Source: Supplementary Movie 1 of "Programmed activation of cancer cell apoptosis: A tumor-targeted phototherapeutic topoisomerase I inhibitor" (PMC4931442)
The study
The authors made PT-1, a compound designed to carry a masked topoisomerase I inhibitor (SN-38), a biotin unit meant to direct it to cancer cells, and a nitrobenzyl group meant to be cut by light. They test it in cultured human cells and in mice, with and without irradiation at 365 or 405 nm.

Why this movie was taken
It is the no-irradiation member of a pair of 24 h live recordings of A549 human lung carcinoma cells (spelled A459 in the movie legend); the other movie includes irradiation. The frames are a single greyscale transmitted-light field, with no fluorescent marker, colour code, printed clock or scale bar. The legend does not state the PT-1 dose or incubation; related still images used 10 nM for 30 min, so PT-1 treatment here is likely but not confirmed. The file has 289 frames, which would fit about one every 5 min over 24 h, but the interval is not stated.

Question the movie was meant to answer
How do the cells look and behave over 24 h when no activating light is given?

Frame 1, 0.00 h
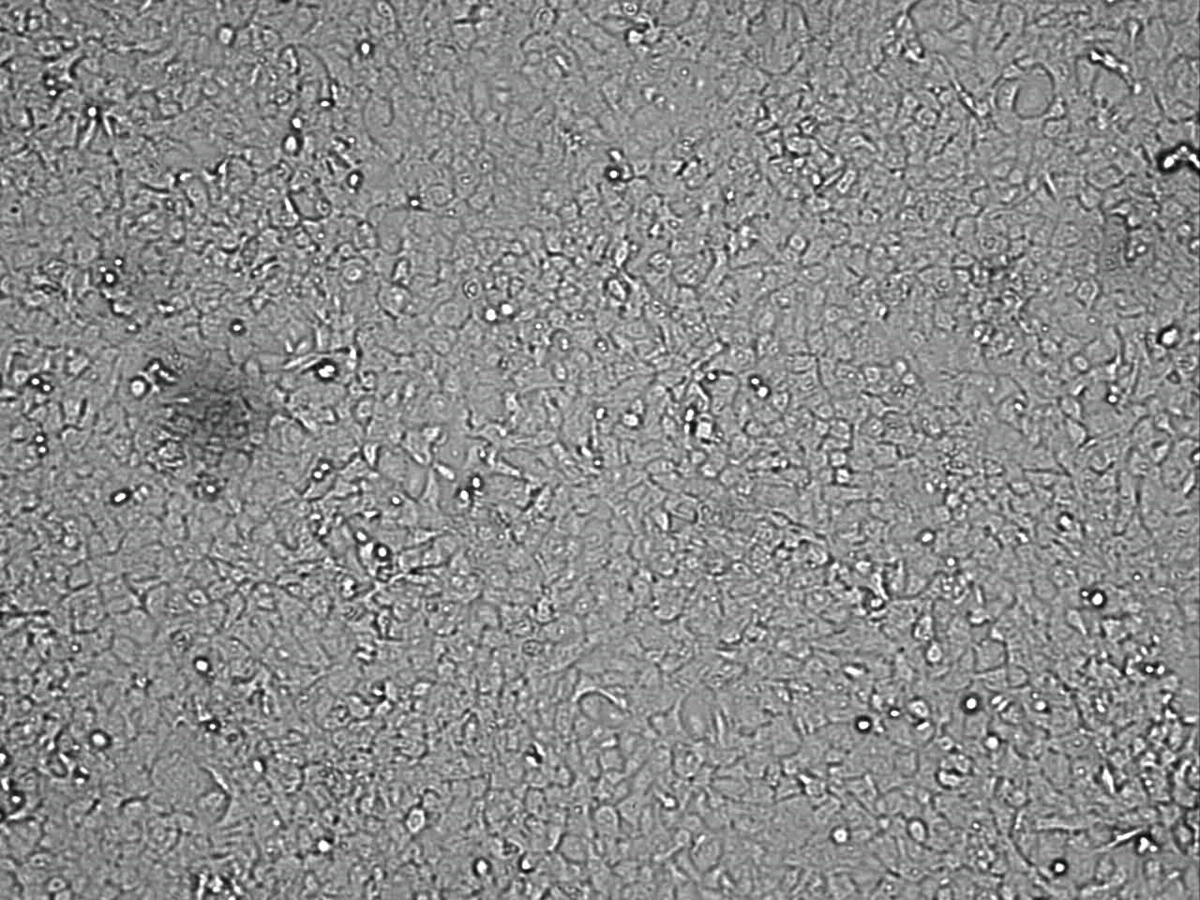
A549 cells, a lung adenocarcinoma line with an alveolar type II-like origin, are growing here as an adherent epithelial sheet. Integrin adhesions hold them flat on the substrate, and in healthy culture they typically divide every day or two (38 h in one report, PMC5986631), rounding up for mitosis and then respreading. Each S phase relies on topoisomerase I, which nicks and reseals DNA to relieve twisting ahead of replication forks. Free SN-38 traps the enzyme on the nicked strand; forks that collide with it leave double-strand breaks, leading to arrest and sometimes later apoptosis. In A549 cells, which carry normal p53, a day in low-dose camptothecin, a relative of SN-38, mostly arrests the cycle and kills few (PMC2841137). In PT-1, biotin is meant to promote uptake and the nitrobenzyl cage to withhold active drug until light cuts it. Without that light, the movie probes whether the cells, probably PT-1-treated, carry on normally or suffer from leaky or intrinsic toxicity.

At the start the sheet is nearly confluent: most cells are flat, polygonal to spindle-shaped and low in contrast, so they are well attached, and some show a nuclear outline. Smoother patches probably hold very thinly spread cells, though small gaps are possible. Scattered rounded, refractile cells, some paired, could be mitotic, newly divided, dying or loosely attached; one frame cannot separate these. There is no widespread rounding or detachment, so this is a largely intact baseline.

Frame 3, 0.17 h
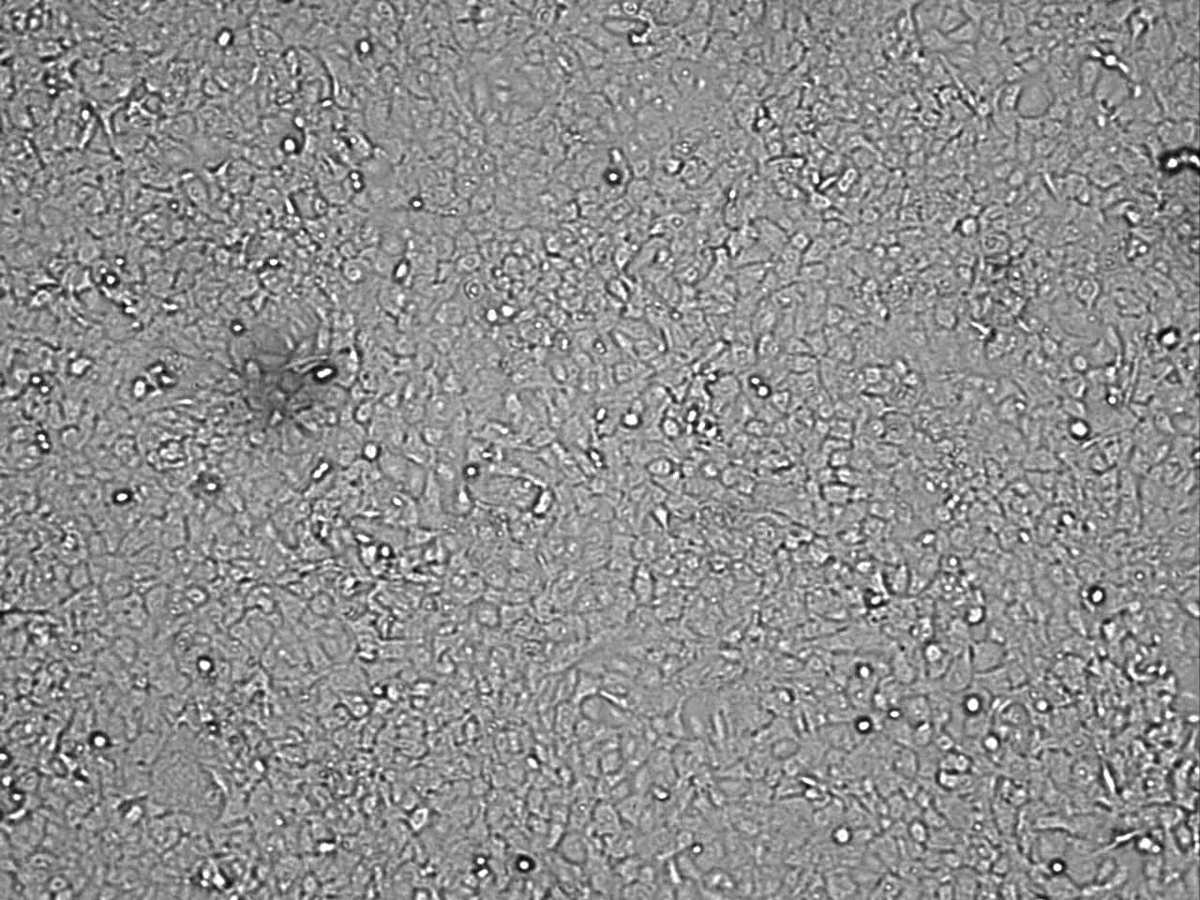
The A549 sheet holds its attachment over these ten minutes, and a first cell already looks to be dividing. In the upper left, a slightly elongated refractile cell becomes two small touching bodies by 0.17 h, which fits anaphase and cytokinesis, although respreading has yet to confirm it. Most flat cells keep their positions and neighbours, as expected when integrin adhesions and cell contacts turn over without giving way. Elsewhere a few refractile, rounded bodies appear where there was flat sheet, and near the centre-left a group of spindle-shaped cells rearranges around a thin, flat area, probably through local actomyosin contraction and respreading.

Many of the rounded bodies seen at the start stay almost in place, so they are probably attached or at least resting on the sheet. The new ones could be cells entering mitosis, cells withdrawing as they die, or loose cells drifting in. The shadow sliding across the sheet is out-of-focus material, not spreading damage.

This says little about the cage, since replication damage from any leaked SN-38 would normally take hours to alter cell shape.

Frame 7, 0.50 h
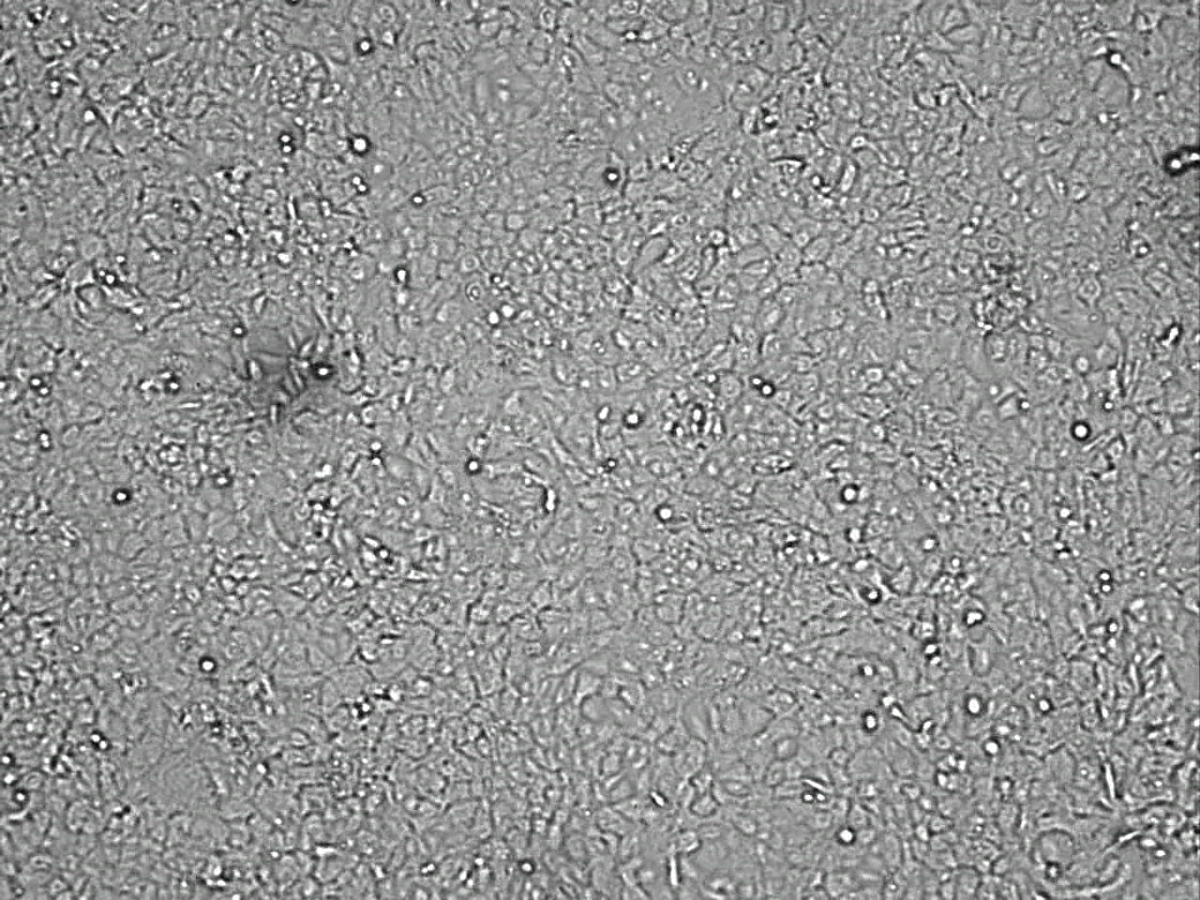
Several A549 cells now appear to be going through mitosis. In the upper left, a rounded, refractile cell stays single until 0.42 h, then becomes two smaller touching bodies by 0.50 h; the pair that formed close by at 0.17 h is still joined. That speed fits anaphase and cytokinesis, in which the spindle separates the chromosomes and an actomyosin ring pinches the cell. Nearby, an elongated cell rounds into a refractile sphere by 0.42 h, as expected when adhesions loosen and cortical tension rises for mitosis, although early death could also round it. Respreading of the paired bodies would confirm division; blebbing or shrinkage would point to apoptotic fragmentation.

Other bright cells to the left lose refractility, probably as they flatten, while the spindle-shaped group keeps shifting locally. The surrounding sheet remains attached.

If these are divisions, entry into mitosis is not acutely blocked. Such cells probably finished S phase hours ago, so they do not yet test for leaked SN-38.

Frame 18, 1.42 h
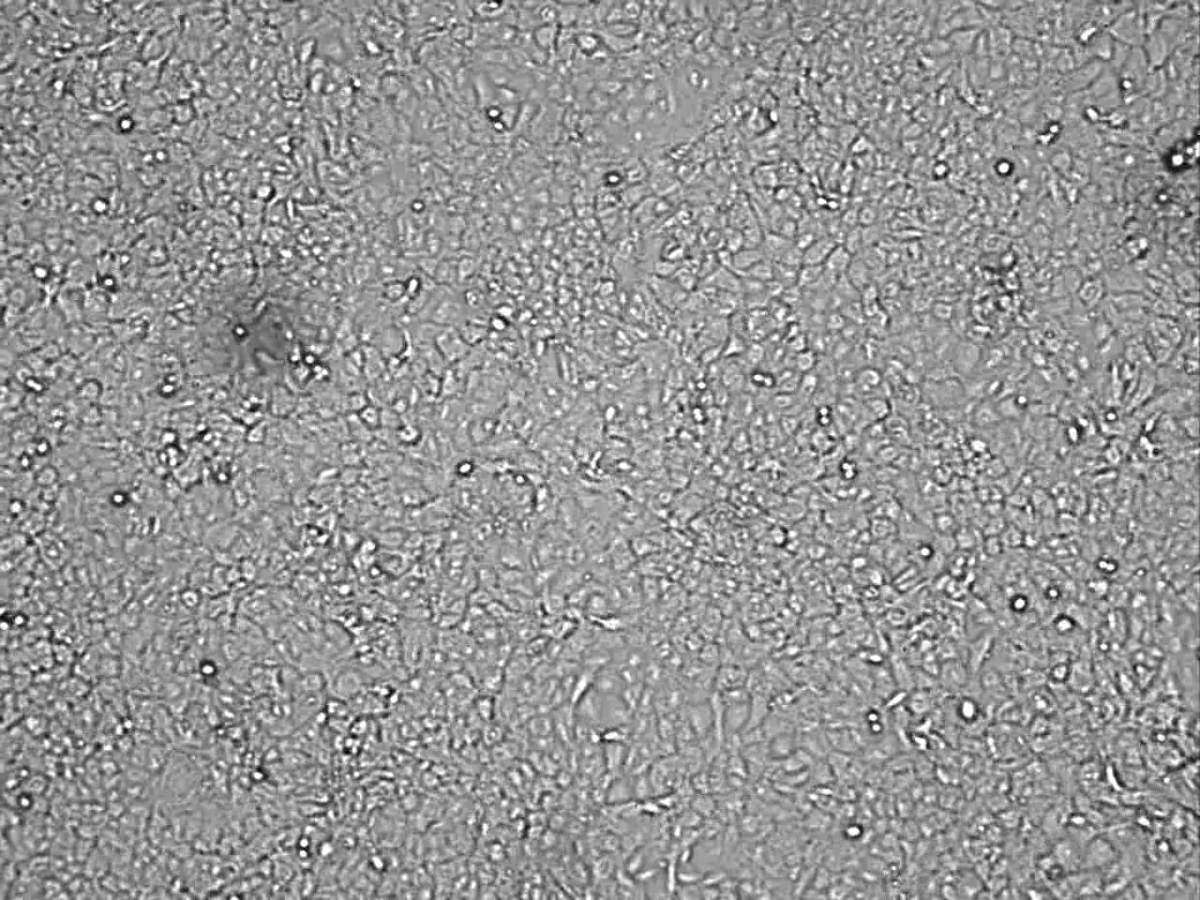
The A549 cells are completing division, and the two candidates from the last note now have the outcome that fits mitosis. In the upper left, the rounded sphere becomes two touching bodies by 0.67 h. Both these and the neighbouring pair then lose refractility from about 0.83 h, and by 1.42 h they are hard to tell from the flat sheet. This is what daughters do when cortical tension falls and integrin adhesions re-form; apoptotic fragments would be expected to stay bright and shrink. Splitting is quick, while respreading takes roughly half an hour or more.

Elsewhere, some refractile cells vanish into the sheet as new ones round up, so mitotic entry and exit probably continue together. A few rounded bodies persist unchanged and may be dead or loosely attached. Beside the spindle-shaped group, one bright cell becomes a cluster of small bodies by 1.25–1.42 h, which could be division or blebbing death.

The surrounding sheet remains attached, with no sign of general acute toxicity, though slow replication damage remains untested.

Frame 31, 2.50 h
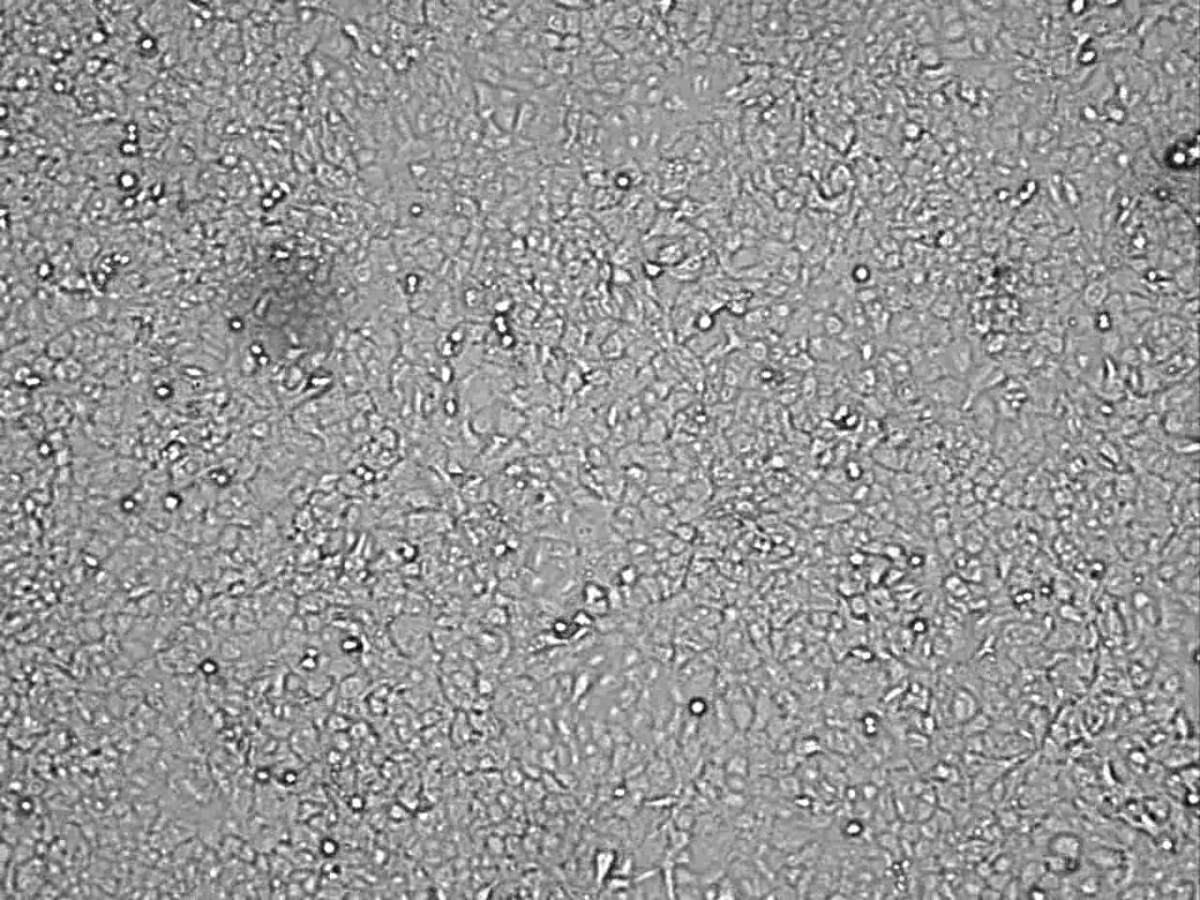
The A549 cells keep entering and leaving mitosis. Just below the shadow, an elongated cell contracts into a refractile sphere by 2.00 h, stays single at 2.17 h, then becomes two touching bodies by 2.33 h that remain paired at 2.50 h. This fits mitotic rounding, a short metaphase wait for spindle attachment, then anaphase and cytokinesis. To its right, a spindle-shaped cell also shortens and brightens by 2.00 h and seems to give separate bodies soon after, probably another division. A smooth oval patch appears beside it, either a thinly spread cell or a small gap left as neighbours retract.

The cluster of small bodies I left open next to the shadow gives way to elongated, flatter cells, which leans toward division and respreading over blebbing death, though identities are hard to track. More rounded bodies gather in the upper left; drifting dead cells could contribute. The surrounding sheet stays attached, so there is no acute toxicity, but 2.5 h is still early for replication damage.

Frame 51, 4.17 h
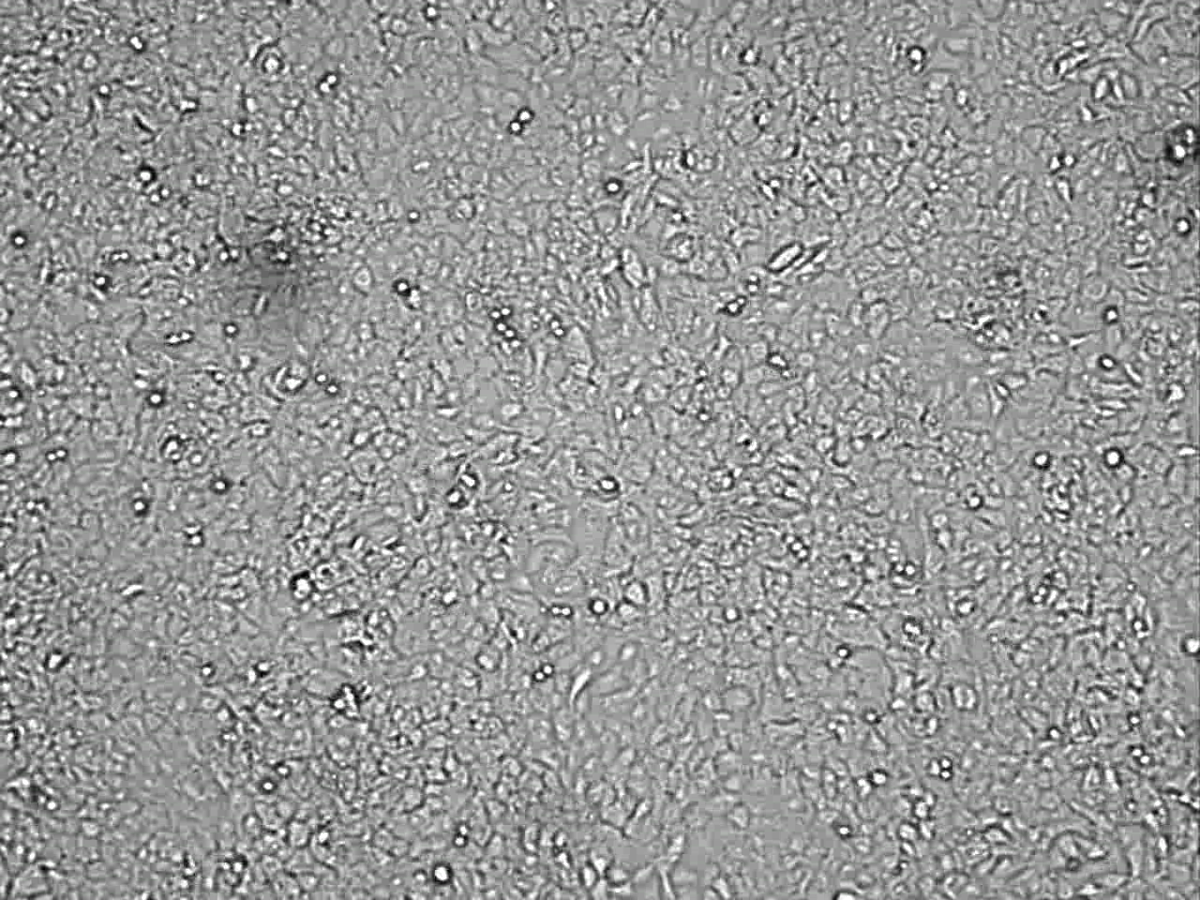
A549 cells are still entering and completing mitosis at 4 h, at roughly nine or ten clear divisions an hour in this field, so no strong G2 checkpoint has visibly halted the population. Near the top centre of the sheet, a cell stands out as a single refractile sphere by 3.58 h, lengthens by 3.92 h and forms two separate bodies by 4.17 h, as expected when the spindle elongates and the actomyosin ring cleaves the cell. Farther right, a body round at 3.08 h becomes two joined bodies by 3.58 h, which then elongate, probably as daughters re-establish adhesions. A larger, lens-shaped cell beside them grows refractile by 4.17 h and may be retracting for its own mitosis. The pair below the shadow also fades into the sheet by about 3 h, which supports division.

Not every bright body follows this course. A small cluster right of the shadow stays refractile throughout, longer than ordinary respreading; it could hold dead or loose cells, or successive divisions.

If SN-38 had leaked early, ATR–Chk1 signalling should restrain mitotic entry. Yet many cells dividing now may have been past most of S phase at the start, so later cohorts remain the stronger test. The sheet stays attached.

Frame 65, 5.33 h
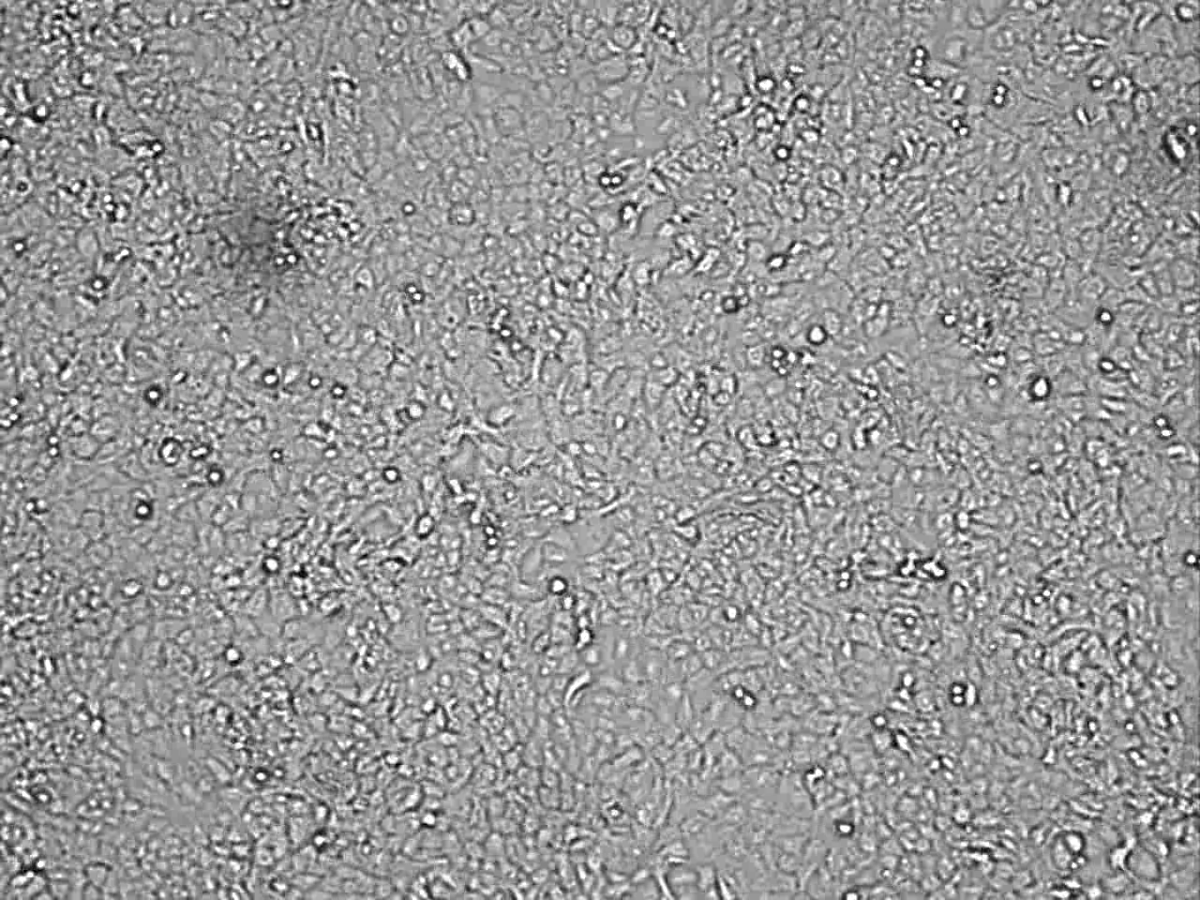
A549 cells still enter and complete mitosis past 5 h. Right of centre, the lens-shaped cell that brightened beside the two daughters contracts by 4.33 h, is a refractile sphere at 4.58 h and becomes two bodies by about 4.7 h, so neighbouring cells divided roughly an hour apart. Just below and to the right of the shadow, a compact refractile body that has sat in place since about 0.5 h stays single through 4.92 h and is a pair from 5.00 h. If it is one cell throughout, it waited hours to split, far longer than its neighbours, as a spindle checkpoint delay would produce. In the lower centre, a third cell splits between 5.17 and 5.33 h.

Several refractile bodies now crowd the upper right, perhaps neighbouring mitoses, though dying or loose cells remain possible. The bright chain right of the shadow still has not flattened, which favours dead or loosely attached cells.

Cells dividing now were probably in G2 or late S at the start, so this only begins to test for leaked SN-38. The sheet remains attached, with local rearrangement among the spindle-shaped cells.

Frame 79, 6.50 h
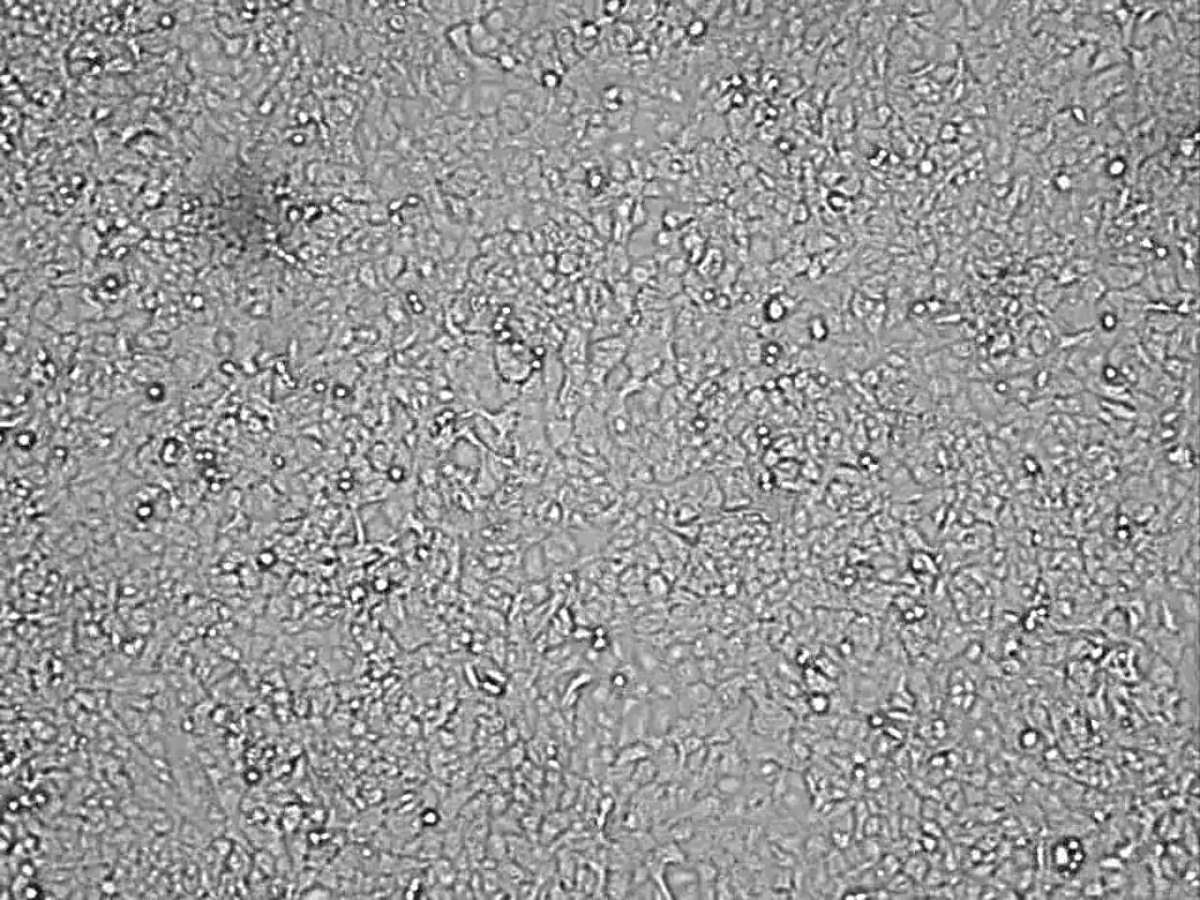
A549 cells keep cycling through mitosis at 6.5 h, and daughters still re-form attachments. At the far left, a cell stands out as a sphere at 5.75 h, becomes two touching bodies by 5.92 h and melts into the sheet by about 6.33 h. Closer to centre, a rounded cell becomes a pair by 5.92 h, whose bodies elongate and move apart by 6.33 h, as expected when daughters respread and migrate on renewed adhesions.

The bright chain right of the shadow keeps its four or so refractile bodies through 6.50 h and gains a curved, contracted cell along one side. Such persistence favours dead, arrested or loosely attached cells over ordinary mitosis. The pair just below and to the right of the shadow also stays compact, and several single spheres farther left hardly change. Near the lower right corner, a large sphere at 5.58–5.83 h cleaves into several lobes by 6.08 h and stays lobed, which could be a multipolar mitosis, blebbing or several cells together.

Entry continues without widespread detachment. That argues against a strong early G2 block, but cells in early S phase at the start may not have reached mitosis yet.

